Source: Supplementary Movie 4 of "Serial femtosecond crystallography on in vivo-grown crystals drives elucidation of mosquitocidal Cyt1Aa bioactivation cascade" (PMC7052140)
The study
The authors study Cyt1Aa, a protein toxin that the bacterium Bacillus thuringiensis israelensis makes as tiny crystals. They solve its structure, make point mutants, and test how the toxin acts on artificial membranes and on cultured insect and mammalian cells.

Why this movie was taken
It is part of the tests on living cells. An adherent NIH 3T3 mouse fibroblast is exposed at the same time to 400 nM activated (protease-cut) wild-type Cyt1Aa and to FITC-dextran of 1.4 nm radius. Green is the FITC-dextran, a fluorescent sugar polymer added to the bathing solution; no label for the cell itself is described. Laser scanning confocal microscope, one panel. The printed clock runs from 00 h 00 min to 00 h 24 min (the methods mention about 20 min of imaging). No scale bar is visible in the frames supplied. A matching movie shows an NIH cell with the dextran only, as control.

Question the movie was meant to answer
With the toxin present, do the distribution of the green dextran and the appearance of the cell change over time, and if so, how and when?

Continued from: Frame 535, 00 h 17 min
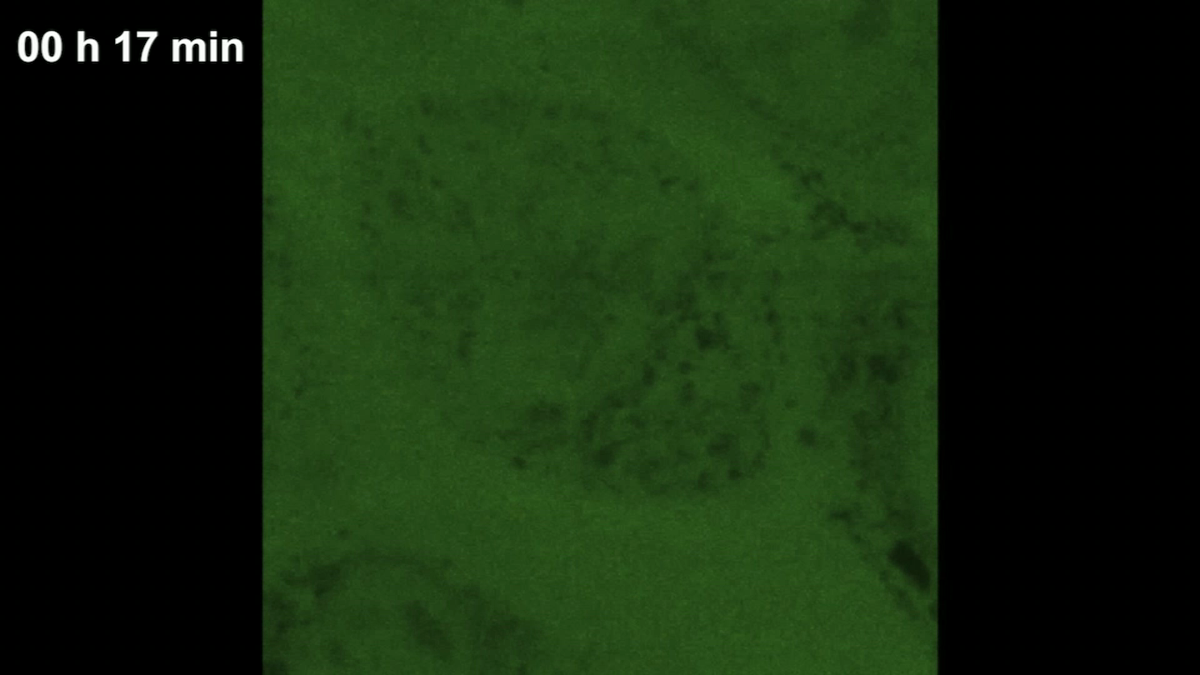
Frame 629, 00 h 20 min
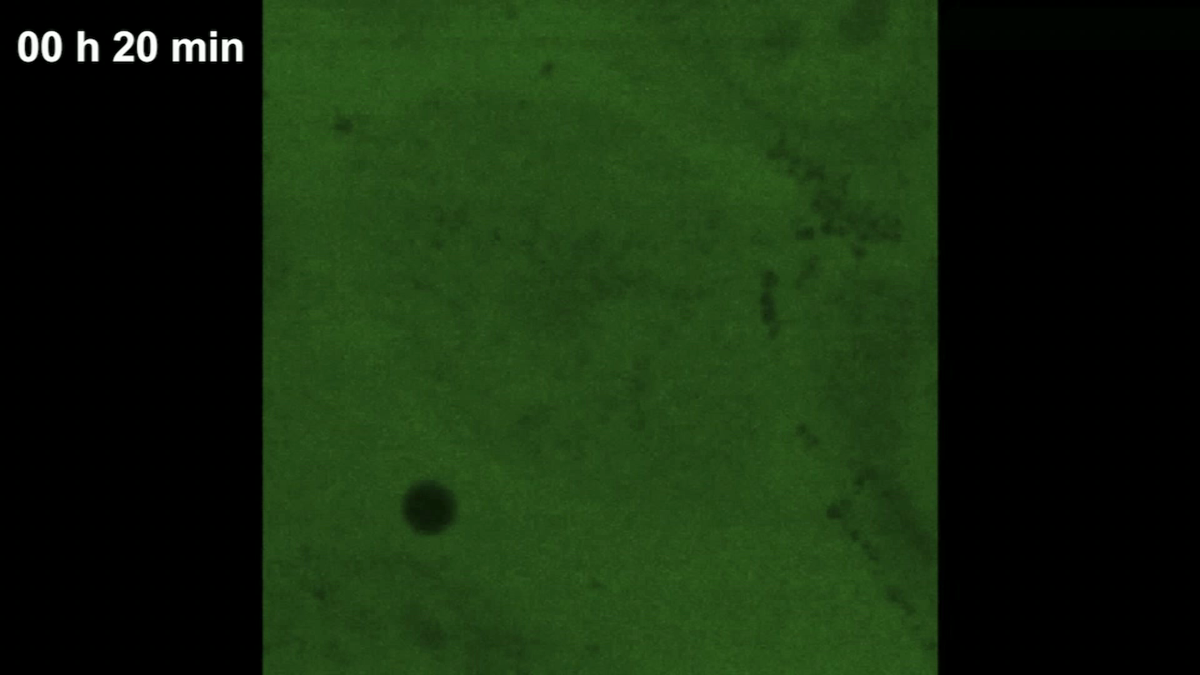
The fibroblast's plasma membrane no longer holds a large dextran gradient: the cell settles at about 90% of the bath's level, a residual dimness that the volume taken up by organelles and macromolecules could explain. The remaining organelle contrast now goes too. The dark bodies at its lower end persist to about 18 minutes, then fade, leaving faint mottling and dimmer patches in the presumed nucleus. Organelles breaking up, dispersing or admitting tracer would all fit. However, granules in neighbouring cells fade alongside them while a row of dots beside the fibroblast sharpens steadily, so a shift of the focal plane is the likelier cause. These sharpening rows lie along the cells' margins, where similar dots were visible before any cell leaked. They are therefore probably material outside the cells, and say little about sealed compartments within.

A compact sphere about a sixth of the fibroblast's width stands out sharply from 20 minutes in the gap next to the lower-flank neighbour, after a blurred body has wandered through the same area, and it shifts position between frames. It excludes dextran, so it is either membrane-sealed or solid. It may be a vesicle or fragment shed by a damaged cell, but it is never seen budding from the fibroblast, so it is not evidence of blebbing here; it could equally be unrelated material drifting into the plane.

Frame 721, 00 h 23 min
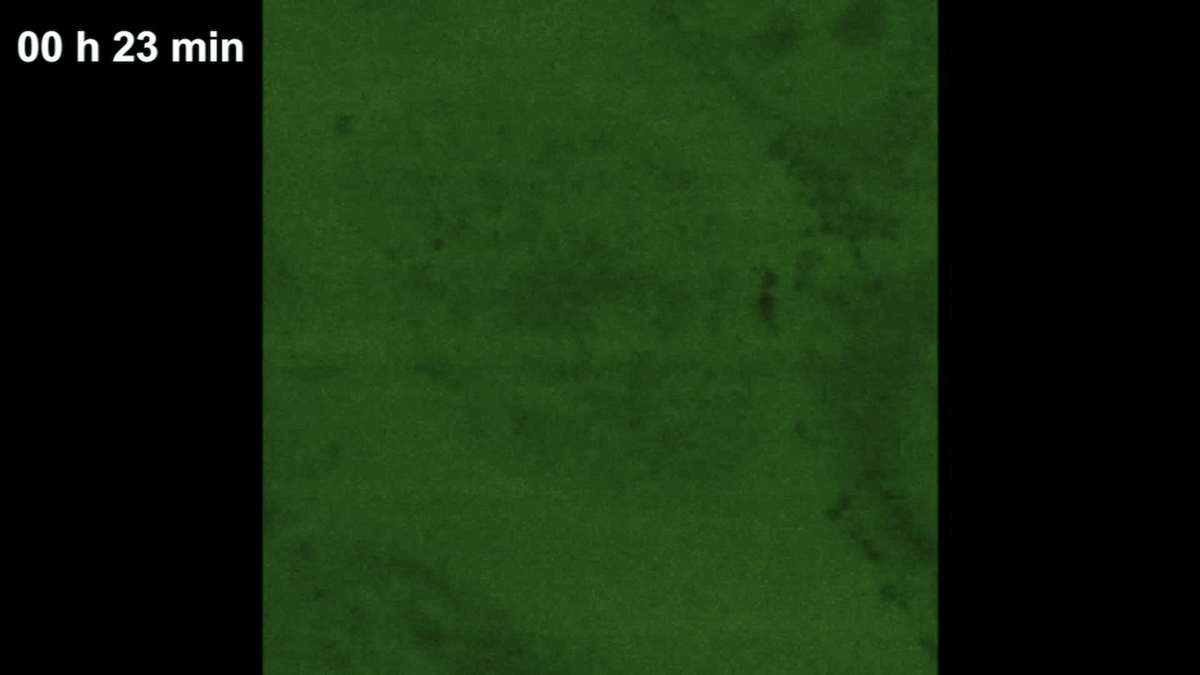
The fibroblast stays equilibrated with the bath and does not rebuild a dextran gradient: from 20 to 23 minutes its interior holds steady at about 90% of the bath's level, with faint, fluctuating mottling and dimmer patches in the presumed nucleus. The tracer has now reached its limit as a reporter. With dextran nearly equal on both sides, resealing would simply trap it inside, so this plateau cannot show whether the lesions remain open. Evidence for lasting lesions comes from the earlier filling phase.

Rows of dots along the neighbours' margins and beside the fibroblast still exclude dextran. Because they lie at the edges of cells, they are probably debris or attachment remnants and cannot be taken as organelles that outlast the plasma membrane.

The sphere stays dark and sharp until about 22 minutes, then alternately blurs and darkens again as it wanders away, and leaves the imaged field late in the 23rd minute. Filling with dextran would not reverse in this way, so it more likely bobs in and out of the focal plane without admitting tracer. Its free movement shows it is not attached to the fibroblast, and its origin remains unknown. No blebbing or bursting is visible.

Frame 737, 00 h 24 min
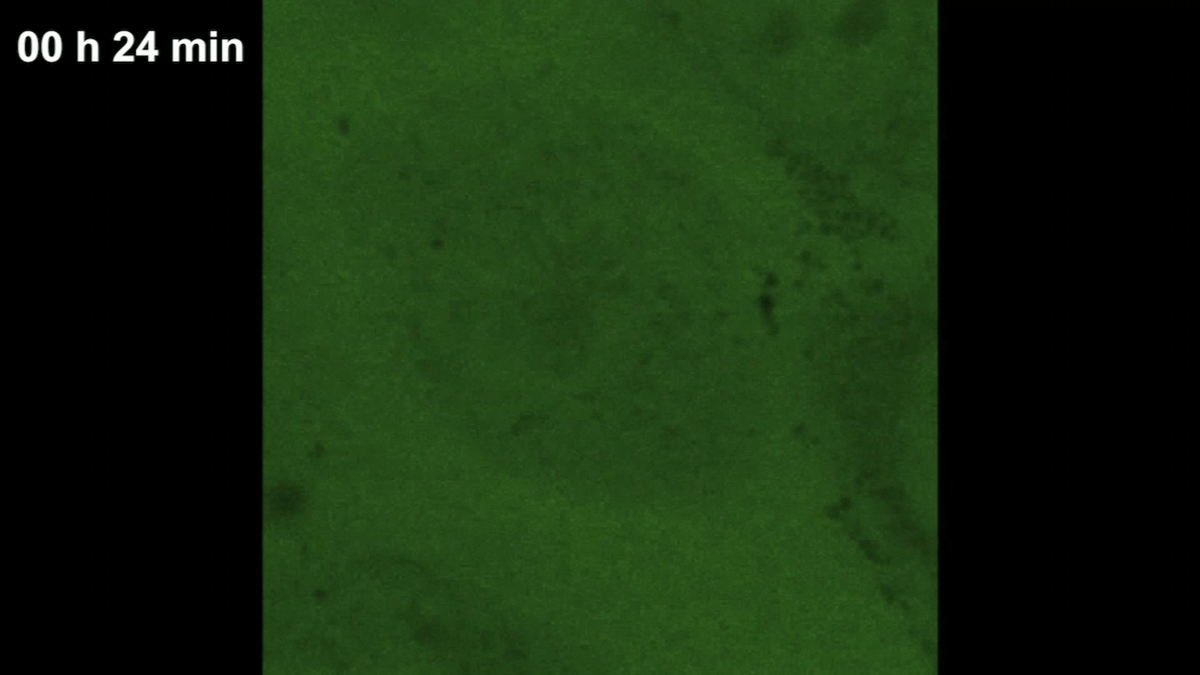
The fibroblast remains equilibrated with the bath in the last minute: its interior holds at about 90% of the bath's level, with faint mottling and dimmer patches in the presumed nucleus, and no blebbing, collapse or detachment. The rows of dots along the cell margins are unchanged.

A blurred, rounded body that excludes dextran enters from the edge of the field, away from the fibroblast, faint at first and then darker. It returns close to where the drifting sphere left less than a minute before, so it is probably the same floating object, and nothing links it to the fibroblast.

Over the movie, the cells exclude dextran for several minutes, then fill gradually and at different times, while organelles stand out dark against the filled cytosol. This fits toxin damage that breaches the plasma membrane without visible rupture. In the matching dextran-only movie the cell stays dark for the full 24 minutes, which supports attributing the entry to Cyt1Aa, although each condition shows only one field. The filling cannot separate pores from detergent-like lesions.

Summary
The fibroblast's plasma membrane keeps FITC-dextran, a 1.4 nm-radius polymer, in the bath, so tracer inside the cell reports failure of that barrier. With activated Cyt1Aa present, the central cell excluded dextran for more than nine minutes while broadening by almost a fifth, possibly through swelling from leaks too small for dextran. Its neighbours failed first: one began to fill between 4 and 5 min, two others together at about 7 min. The fibroblast's cytosol rose slightly by the end of 9 min, stood at about 22% of the bath's level at 10 min, 56% near 12 min and 84% at 16 min, then levelled off near 90%. The steps near 5 and 10 min affect all the cells at once and probably mark pauses in the recording, so real intervals are longer than the clock shows. Dark bodies, probably organelles closed to the tracer, stood out as the cytosol filled, then faded between 16 and 20 min in several cells together, most likely through a focus shift. Until 24 min no gradient returned, and no blebbing, bursting or detachment was visible. Sustained filling fits persistent membrane lesions outpacing repair, but cannot distinguish pores from detergent-like damage.

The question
Yes, both change. Dextran is excluded from the fibroblast at 0 and 5 min, present faintly and throughout its cytosol at 10 min, and nearly equal inside and outside at 17 and 24 min. The cell broadens between 0 and 10 min and then hardly at all; its boundary later becomes faint because the tracer contrast disappears, not because it demonstrably bursts. The dextran-only control cell stays dark for 24 min, so dextran entry is specific to the toxin condition in these two fields. That control cell broadens too, by about a third, mostly after 10 min, so broadening is not specific. The movie therefore answers clearly for dextran distribution, less exactly for timing, and only partly for cell appearance, since the cell is unlabelled and focus shifts. The lesion type remains unresolved.

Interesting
First, cells sharing one bath fail minutes apart: the upper-flank neighbour leaks before 5 min, the central fibroblast not appreciably until nearly 10 min. They may differ in bound toxin, lipid composition or repair. The staggering is clear, its cause a guess. Labelled toxin with calcium imaging, with and without extracellular calcium, would test binding and repair.

Second, the fibroblast broadens before dextran enters and almost stops once it does. Early lesions may pass ions and water only, then widen or multiply. The broadening is measured, but true toxin-driven swelling is uncertain because the control cell also broadens, though later. Volume from z-stacks in several cells per condition, ion dyes, dextrans of several sizes and an osmotic protectant would test this.

Third, the dark bodies inside the fibroblast still exclude dextran for at least six minutes after its cytosol begins to fill, so the plasma membrane fails before some internal compartments. Their membranes may escape toxin, or they may be solid lipid droplets. Their later fading does not show that they open, and the dots still dark at 24 min lie along cell margins and are probably outside the cells. Organelle and lipid-droplet markers with labelled toxin and z-stacks would distinguish these.

